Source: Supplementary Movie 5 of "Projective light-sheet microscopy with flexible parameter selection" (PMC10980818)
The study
The authors develop a light-sheet method (props) in which a tilted light sheet sweeps through the sample during one camera exposure, and a rolling shutter on the camera selects which slab of depth is summed into a single 2D image. They test it on cells, zebrafish and Drosophila.

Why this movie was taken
It is a test of fast functional imaging in a living, multicellular sample. A Drosophila embryo expresses the membrane-targeted calcium sensor jGCaMP7s-CAAX (brighter when calcium rises), driven in the mesoderm by Mef2-Gal4. The embryo was dechorionated and held on a glass-bottom dish under a glue-coated coverslip and oil; no drug or wound is mentioned. There is one greyscale panel. Each frame is an oblique plane microscope projection through a slab 8.5 µm deep, with a 20 ms exposure, about 21 ms apart (47.8 Hz, given as 50 Hz in the text), for about 7.9 s. The clock is in ms. Scale bar 50 µm.

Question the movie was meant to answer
Does the calcium signal change in the embryo over tens of milliseconds to seconds, and if so where and when?

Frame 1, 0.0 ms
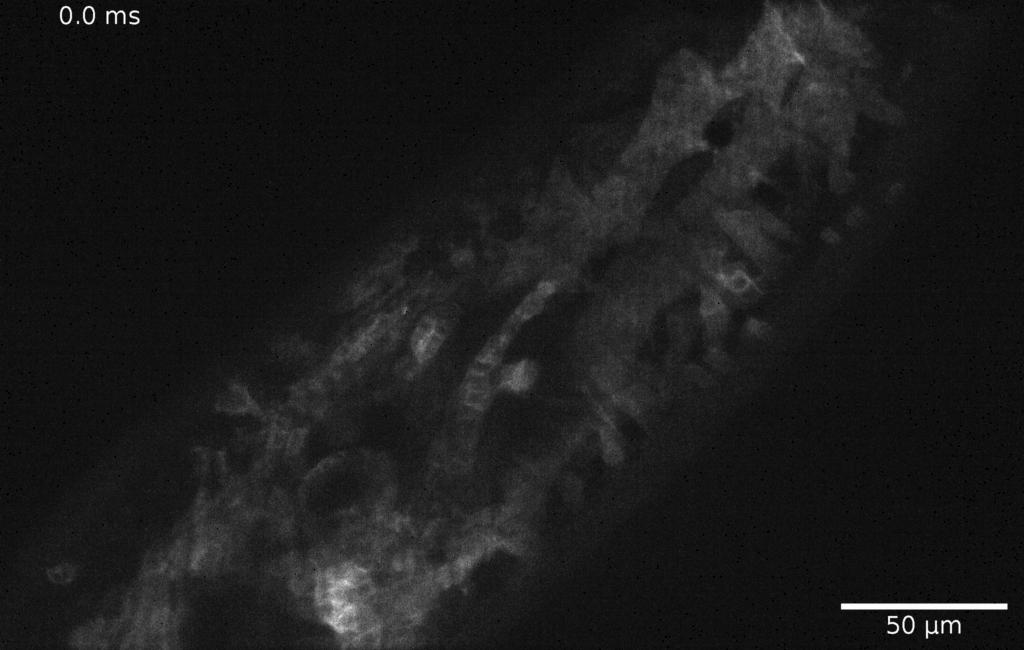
This Drosophila embryo is building its muscles, and Mef2-Gal4 makes the mesoderm report calcium near its own membranes. In other work, this driver labels the lineages that give rise to body-wall muscle, gut muscle and heart. Myoblasts fuse into multinucleate fibres that attach to the epidermis. In maturing fibres, depolarisation opens voltage-gated calcium channels and the sarcoplasmic reticulum releases more calcium, triggering contraction; pumps then clear it. Early twitches are thought to be muscle-driven, with motor neurons coordinating them later. Calcium can also rise in non-contracting cells through store release.

Here the labelled tissue forms broad sheets and elongated, fibre-like pieces around dark interior regions, probably gut or other unlabelled tissue. A narrow column of cells in the interior shows crosswise membranes, so those cells still look separate rather than fused. The flank pieces may be developing body-wall muscles, but their identity and the exact stage are uncertain.

Most of the mesoderm is dim, while one cell cluster near one end is much brighter. That could mean high calcium, but stronger expression or densely packed membranes would look the same. The coming seconds will test this: a calcium event should change brightness over time without matching tissue movement, whereas expression should stay constant.

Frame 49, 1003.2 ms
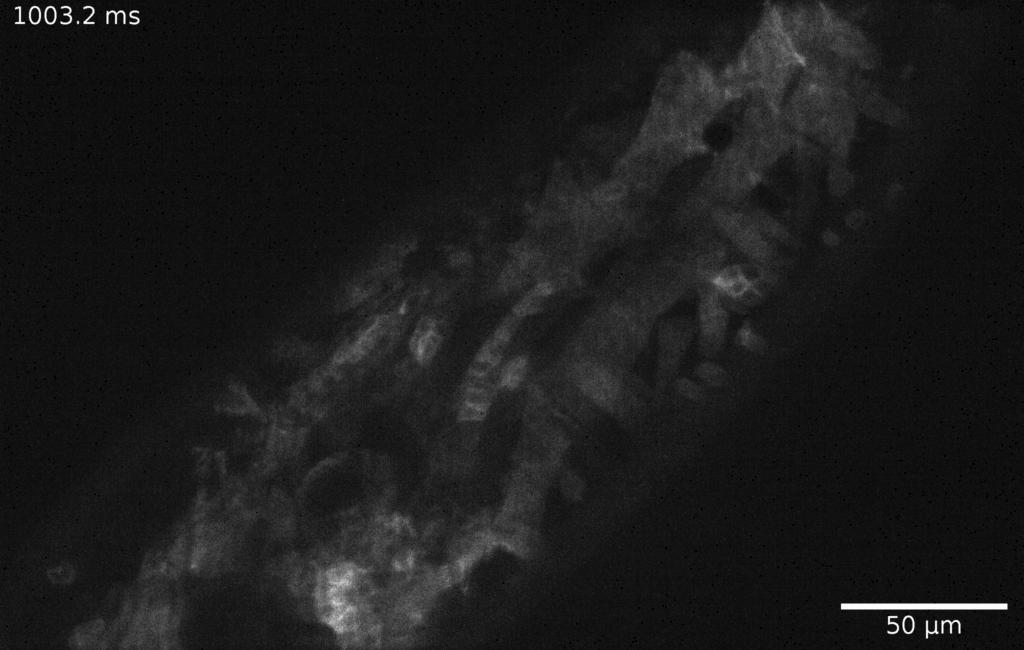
One flank cell or small fibre has a calcium transient, and the mesoderm around it then moves, as expected for a muscle twitch. The club-shaped piece brightens from about 330 ms and is brightest around 500-670 ms while staying nearly in place, so jGCaMP7s-CAAX is probably reporting calcium rising at its membrane. Between 670 and 840 ms its signal almost disappears as the neighbouring sheet shifts inward, and by 1003 ms the nearby round cell lies closer to the interior column. Calcium leading movement fits excitation-contraction coupling, but the abrupt loss is probably the fibre shortening or leaving the imaged slab rather than calcium being cleared.

The ring-shaped flank cell and a patch of sheet near the vanished piece are brighter at the end. This could be further calcium entry or tissue moving into the slab. The bright end cluster stays bright, favouring high expression or dense membranes over a brief transient, although sustained high calcium remains possible.

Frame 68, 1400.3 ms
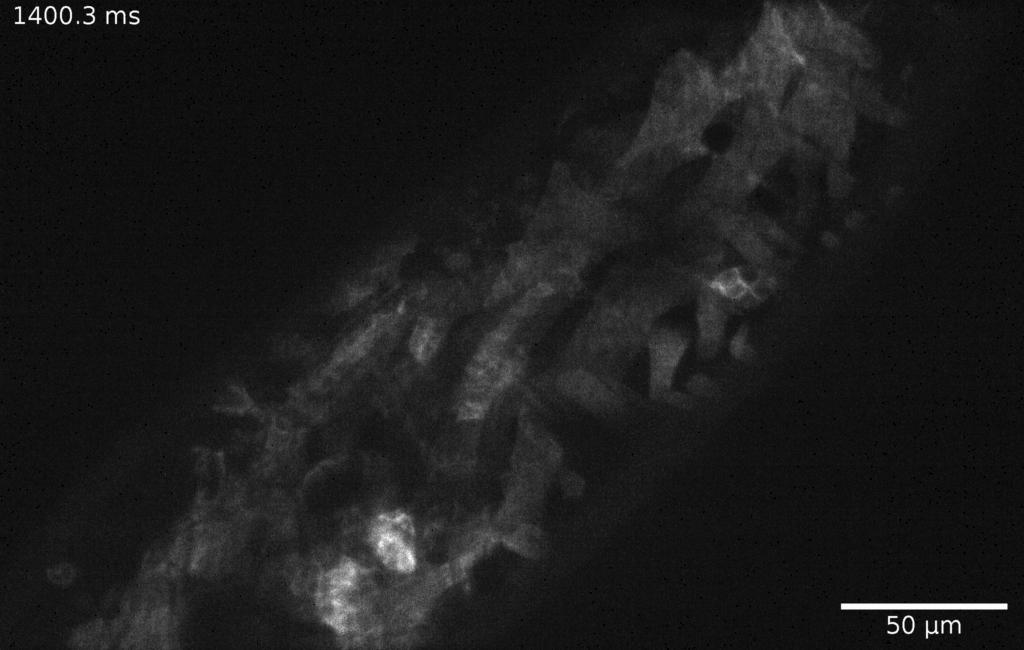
A compact group of cells beside the steadily bright end cluster fires a clear calcium transient. Its jGCaMP7s-CAAX signal is slightly up by 1066 ms, bright by 1129 ms and near its peak at about 1212 ms, then fades only slightly by 1400 ms. The group keeps nearly the same outline and position as it brightens, so calcium entry or store release explains this better than tissue sliding into the slab. The whole group lights up almost together, so it may be one fused fibre or cells coupled by gap junctions. The slow fade reflects both calcium clearance and the sensor's own slow decay. Its steady neighbour does not follow, so the activity is local.

From about 1338 ms a short flank fibre also brightens roughly in place, probably the start of a separate transient. Meanwhile the interior column broadens as the round cell beside it blends into its outline, with little brightening, which suggests passive displacement by contracting tissue.

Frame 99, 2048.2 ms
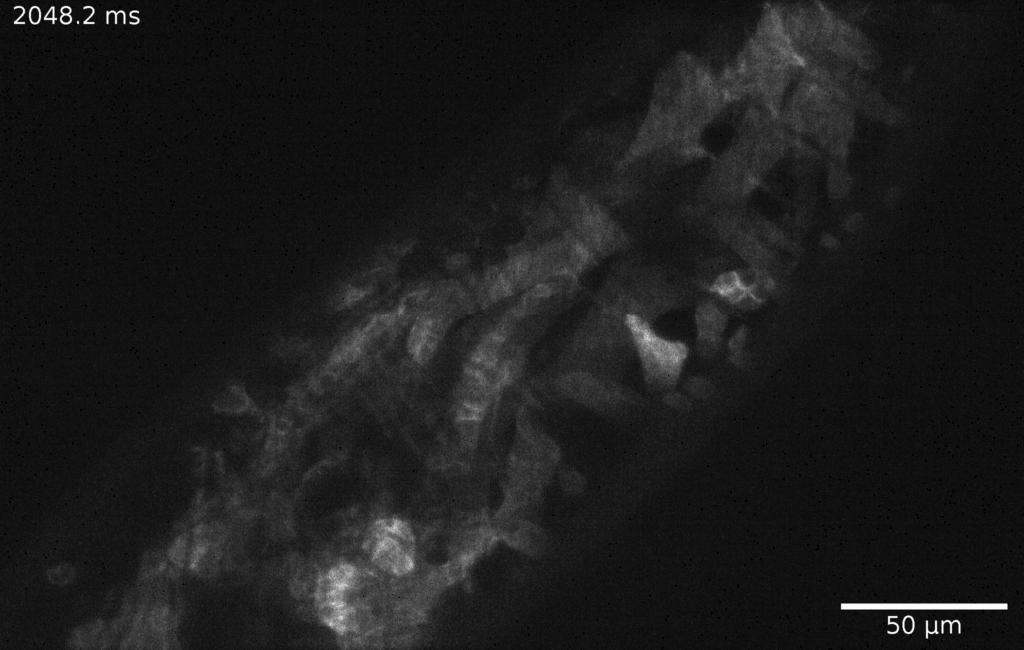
The short flank fibre completes the calcium rise that began at about 1338 ms. Its jGCaMP7s-CAAX signal climbs through 1504 and 1609 ms, is high by about 1713-1839 ms and stays high at 2048 ms. As it brightens, the fibre tilts and draws out a pointed corner toward the interior, while a dark gap opens beside it. Active contraction could do this, but it does not clearly shorten, so pulling by neighbours is possible. Denser membrane in the slab may add some brightness, though dim adjacent fibres favour a real local calcium rise.

The group beside the end cluster is recovering: its signal falls gradually from 1504 ms, leaving cell outlines clearer and still above the surrounding tissue. This probably reflects calcium removal by pumps, smoothed by the slow sensor.

The "ring-shaped flank cell" now looks like several adjoining cells, their borders probably shifting into the slab. The interior column's crosswise membranes also sharpen without a flash, consistent with passive movement.

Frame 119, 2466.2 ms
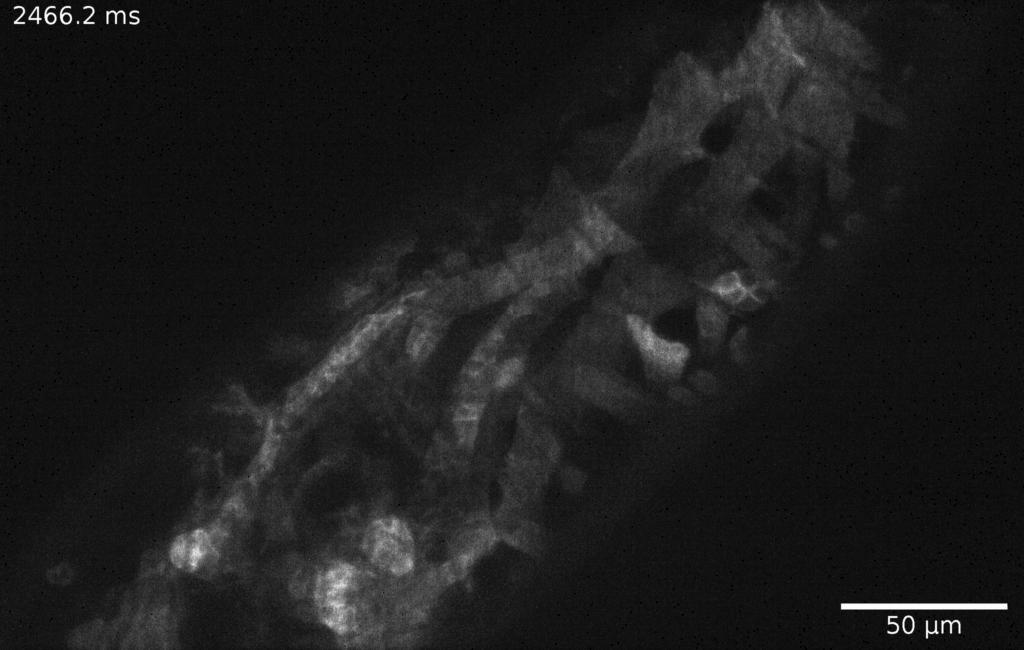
A new calcium transient starts on the opposite flank, where the small group of rounded cells at the tip of a long, beaded strip and roughly the first 50 µm of that strip fire together, as one unit. The tip cells' jGCaMP7s-CAAX signal is just rising at 2194 ms, is bright by 2257 ms, peaks near 2340 ms and eases slightly by 2466 ms. The strip as far as its forked side branch rises steepest within about one frame of them, near 2215 ms, and shifts by no more than about 2 µm. So a real calcium rise is likely, in one fused fibre, in tightly coupled cells or in fibres sharing one input; a slow spread from the tip cells does not fit.

Beyond the branch the strip rises only slightly at first and then steeply toward 2466 ms, so it is probably a second unit recruited later. It also becomes narrower and crisper. A muscle layer tightening or turning edge-on into the slab would stack more membrane and add brightness.

The short flank fibre has dimmed only slightly, so its calcium is probably just starting to clear. The round cell beside the interior column separates from it again without a strong flash, supporting passive displacement.

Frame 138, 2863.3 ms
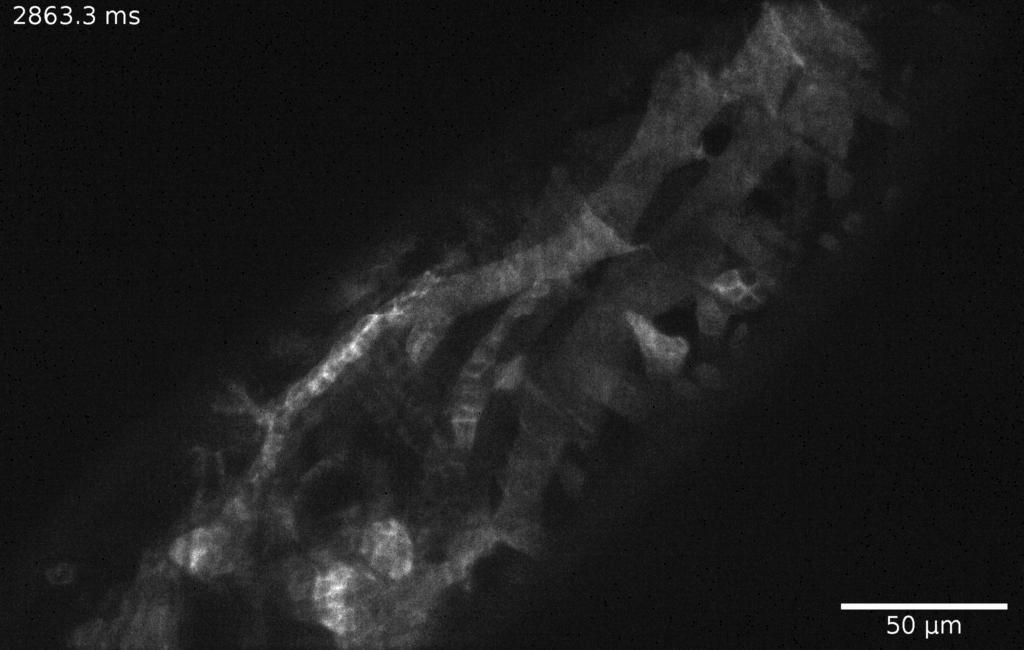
Calcium activity now jumps along this flank in steps, from the tip unit to the strip's middle and then, more weakly, to the sheet segment beyond. The middle, about 50 µm long, rises almost all at once, steepest near 2500 ms, roughly 0.28 s after the tip unit, and peaks around 2700 ms. The sheet segment then gains about a quarter in jGCaMP7s-CAAX signal along its whole length, steepest near 2740 ms, another 0.24 s later. Near-simultaneous rises within each stretch and pauses between stretches suggest separate muscle units recruited in order, perhaps in neighbouring body segments. In other work, late embryos produce partial waves across several segments once motor neurons drive their muscles (PMC3631234). Coupled cells with a delay at each junction could look the same. The strip holds its place and width, so calcium probably drives most of its rise, though its serrated edge also sharpens.

The tip group blurs and broadens as it dims, so calcium clearance and movement out of the slab are probably mixed. The short flank fibre fades further with little change in shape, consistent with recovery. The interior column's crosswise membranes sharpen while its round neighbour dims, probably passive shifts in depth.

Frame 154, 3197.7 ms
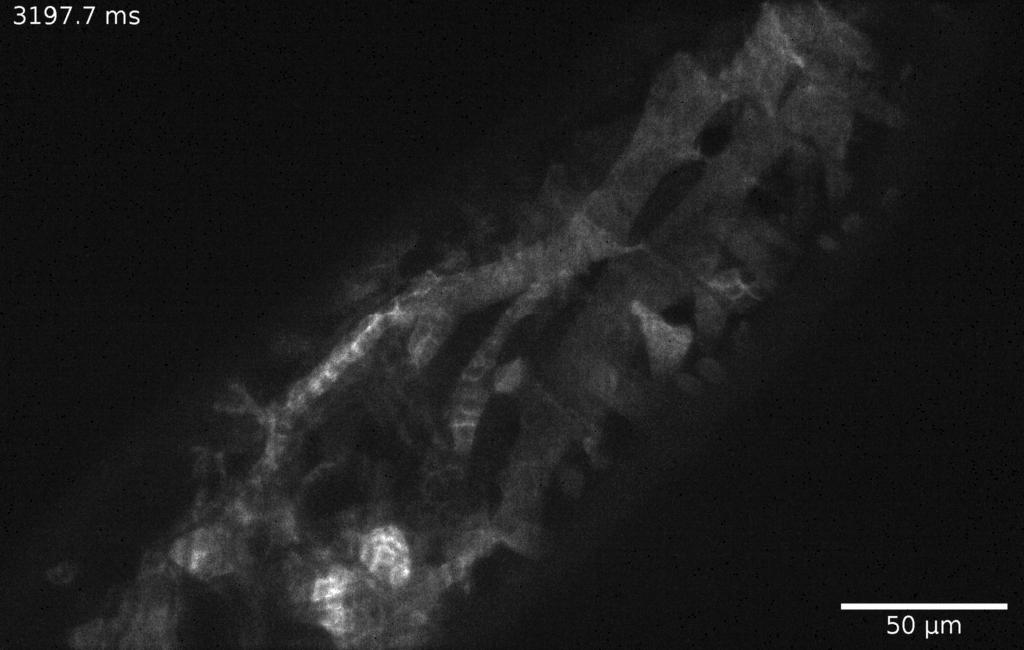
The cell group beside the end cluster is firing a second calcium transient, about two seconds after its first. Its jGCaMP7s-CAAX signal had stopped falling by about 2600-2700 ms, climbs slowly at first, then rises steeply around 3200 ms. It is about half again as bright at 3198 ms as at 2863 ms and still rising. It stays within about 1 µm of its place and its brightest area becomes compact, as in the first event, so a repeated calcium rise is more likely than better alignment with the slab, although its internal membranes also sharpen. Its neighbour, the end cluster, brightens by about a tenth while changing shape.

The beaded strip is recovering: its middle stays brightest but fades gradually, and the tip cells dim further. Calcium is probably being pumped out, with the sensor's slow decay stretching the tail. The sheet segment beyond also dims slightly while its far border draws back 2-3 µm from its farthest point near 2700 ms, perhaps a weak twitch after its small rise.

The short flank fibre also dims, but it spreads from a narrow wedge into a broad triangle, most clearly after about 3030 ms. That fits relaxation as calcium falls, though neighbours may be pulling it or turning it flat in the slab. The interior column and its round neighbour shift only slightly, without a flash.

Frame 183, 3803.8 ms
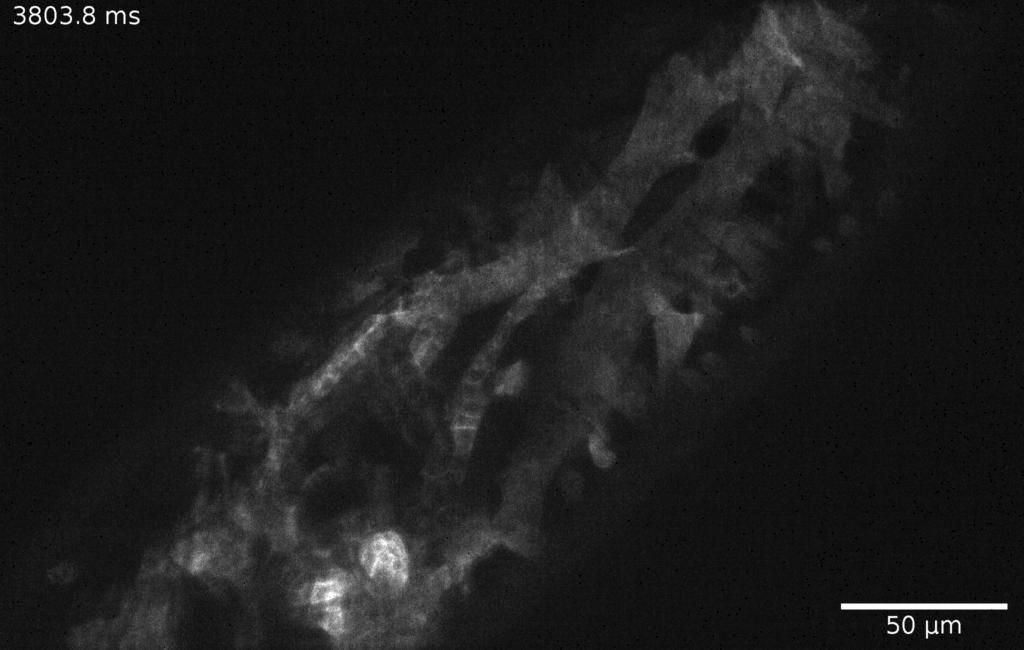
The cell group beside the end cluster reaches the peak of its second calcium transient and begins to recover. Its jGCaMP7s-CAAX signal is highest near 3350 ms, above its first peak, and has fallen by nearly a fifth by 3804 ms while the group stays in place. A repeat in the same cells supports a local, recurring trigger, whether from within the cells or from a nerve.

Across from the interior column, a small flank piece grows back from a speck into a hooked club between about 3010 and 3804 ms. It sits where the club-shaped piece vanished early on and passes through the same hooked outline in reverse, so it is probably that fibre returning to the slab as its surroundings move back. It ends brighter than it was at 0 ms, so some extra calcium is possible, but the gradual growth alone does not show a new rise.

The beaded strip keeps fading in place, with no second wave yet, as expected if calcium is being cleared. The short flank fibre also dims, while its triangle shifts outward, lengthens toward the flank and the dark gap beside it shrinks. That fits relaxation and recoil of the surrounding tissue. The interior column and round cell barely change.

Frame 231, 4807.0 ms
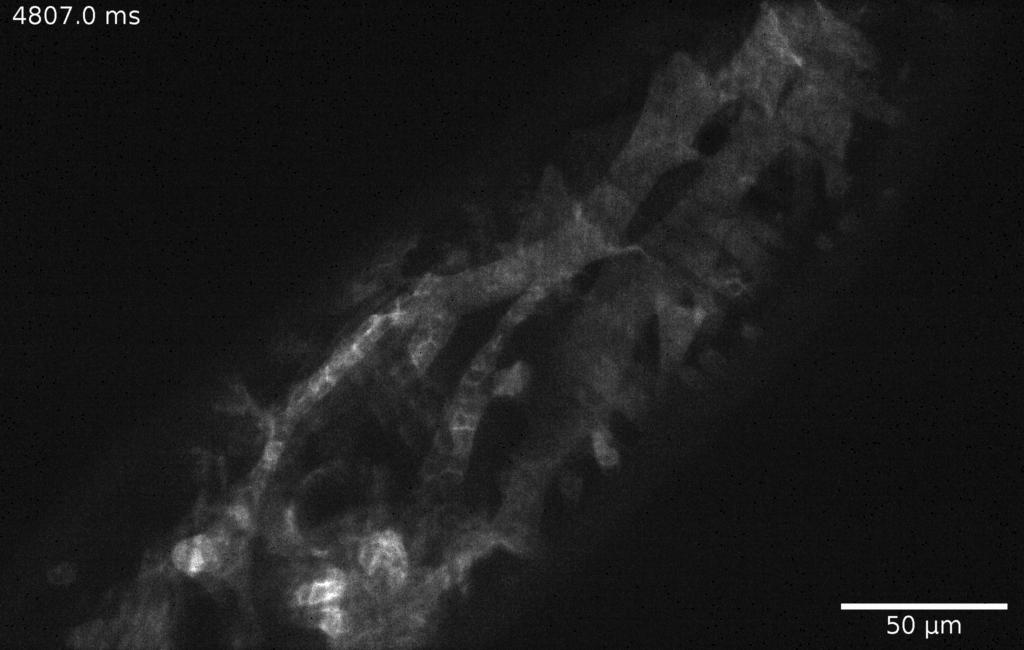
The beaded strip is entering a second activity cycle, again starting with the unit at its tip. The rounded tip cells, which fired about 2.4 s earlier and then recovered, brighten modestly by 4305 ms and then step up sharply near 4600 ms together with the adjoining strip as far as its forked branch. The middle beyond the branch only begins to gain jGCaMP7s-CAAX signal after about 4680 ms. Repeating the tip-first order supports a favoured starting site feeding the next unit, or a recurring shared input; two events cannot establish a rhythm. As before, the tip cells sharpen and the nearby strip narrows, so tightening tissue or membranes turning edge-on probably adds to the rise.

The rounded group beside the end cluster finishes recovering from its second transient: most of its fall comes before about 4140 ms, and it then levels off while its outline loosens. Calcium clearance explains the early fall; movement out of the slab may add to the slow remainder. The short flank fibre keeps dimming as it recovers.

The hooked flank cell lengthens with little further brightening, as expected if the fibre is still sliding back into the slab.

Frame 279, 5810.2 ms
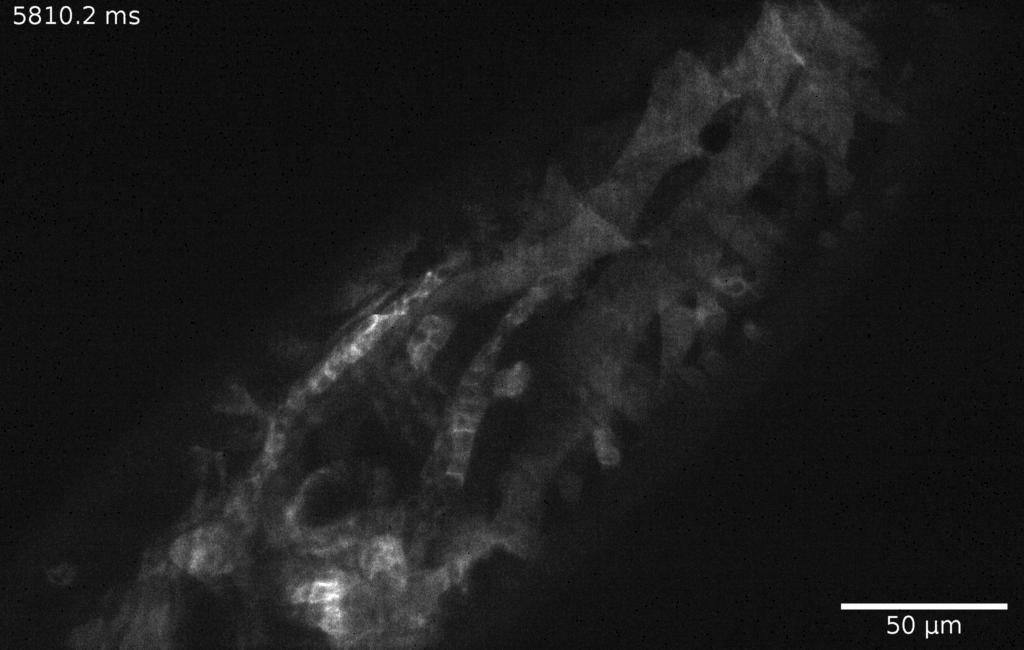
The beaded strip completes a second tip-first activity cycle, but this time the sheet segment beyond does not follow. The tip cells are brightest around 4800-4970 ms and then fade, while the strip's middle rises steepest near 4870 ms, is strongest around 5140-5310 ms and declines slowly. The middle starts about 0.27 s after the tip unit, almost exactly the lag of the first cycle. Repeating both order and delay makes coincidental activation less likely, but coupled units and a shared, staggered input both remain possible. The sheet segment, which rose about 0.24 s after the middle in the first cycle, instead keeps dimming, and its far border moves out about 3 µm, as relaxing muscle would.

The strip holds its course while its jGCaMP7s-CAAX signal rises and falls, so calcium probably drives much of the change. By 5810 ms the stretch nearest the tip has dimmed most, while the end by the sheet stays crisp and beaded, so membrane alignment may be adding to the lasting brightness there. The tip cells also blur as they fade, mixing recovery with depth movement.

The interior column's deeper end and crosswise membranes become clearer without a flash, probably because neighbouring tissue shifts them into the slab.

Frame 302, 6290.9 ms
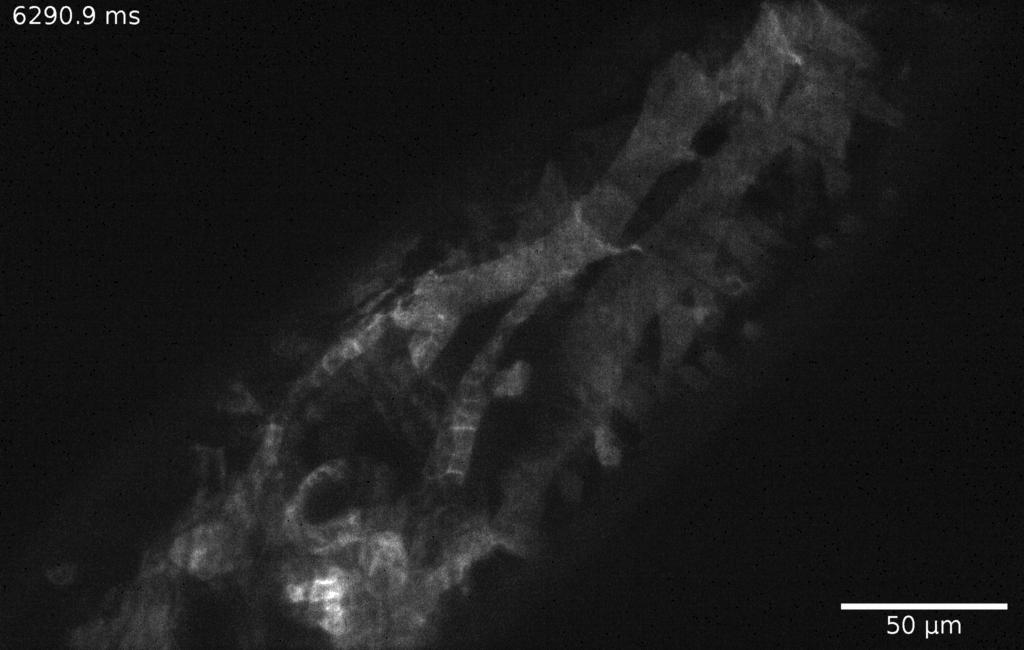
The sheet segment beyond the beaded strip switches on and begins to shorten. Its jGCaMP7s-CAAX signal steps up almost at once along most of its length, steepest near 5940 ms, and is nearly half again as bright by 6290 ms. Its far border stays put at first, then retreats about 5 µm from about 6060 ms. Calcium leading shortening by roughly 0.1 s fits excitation-contraction coupling. The step comes about 1.1 s after the middle of the strip rose, much later than the 0.24 s lag of the first cycle, so a delayed relay or a separate trigger are both possible.

The strip is recovering from its second cycle, with the stretch nearest the tip already dim. Calcium is probably being cleared, but part of the middle falls below its level at the start of the movie, so tissue is also leaving the slab.

The segment's inner corner draws out into a bright point between about 6060 and 6290 ms, consistent with tension. The multi-cell flank group then joins strip and sheet through tissue filling the space between them, which looks more like folding or depth movement than a calcium flash. The curved wall around a dark interior near the bright end also brightens in place. The interior column and its round neighbour barely respond.

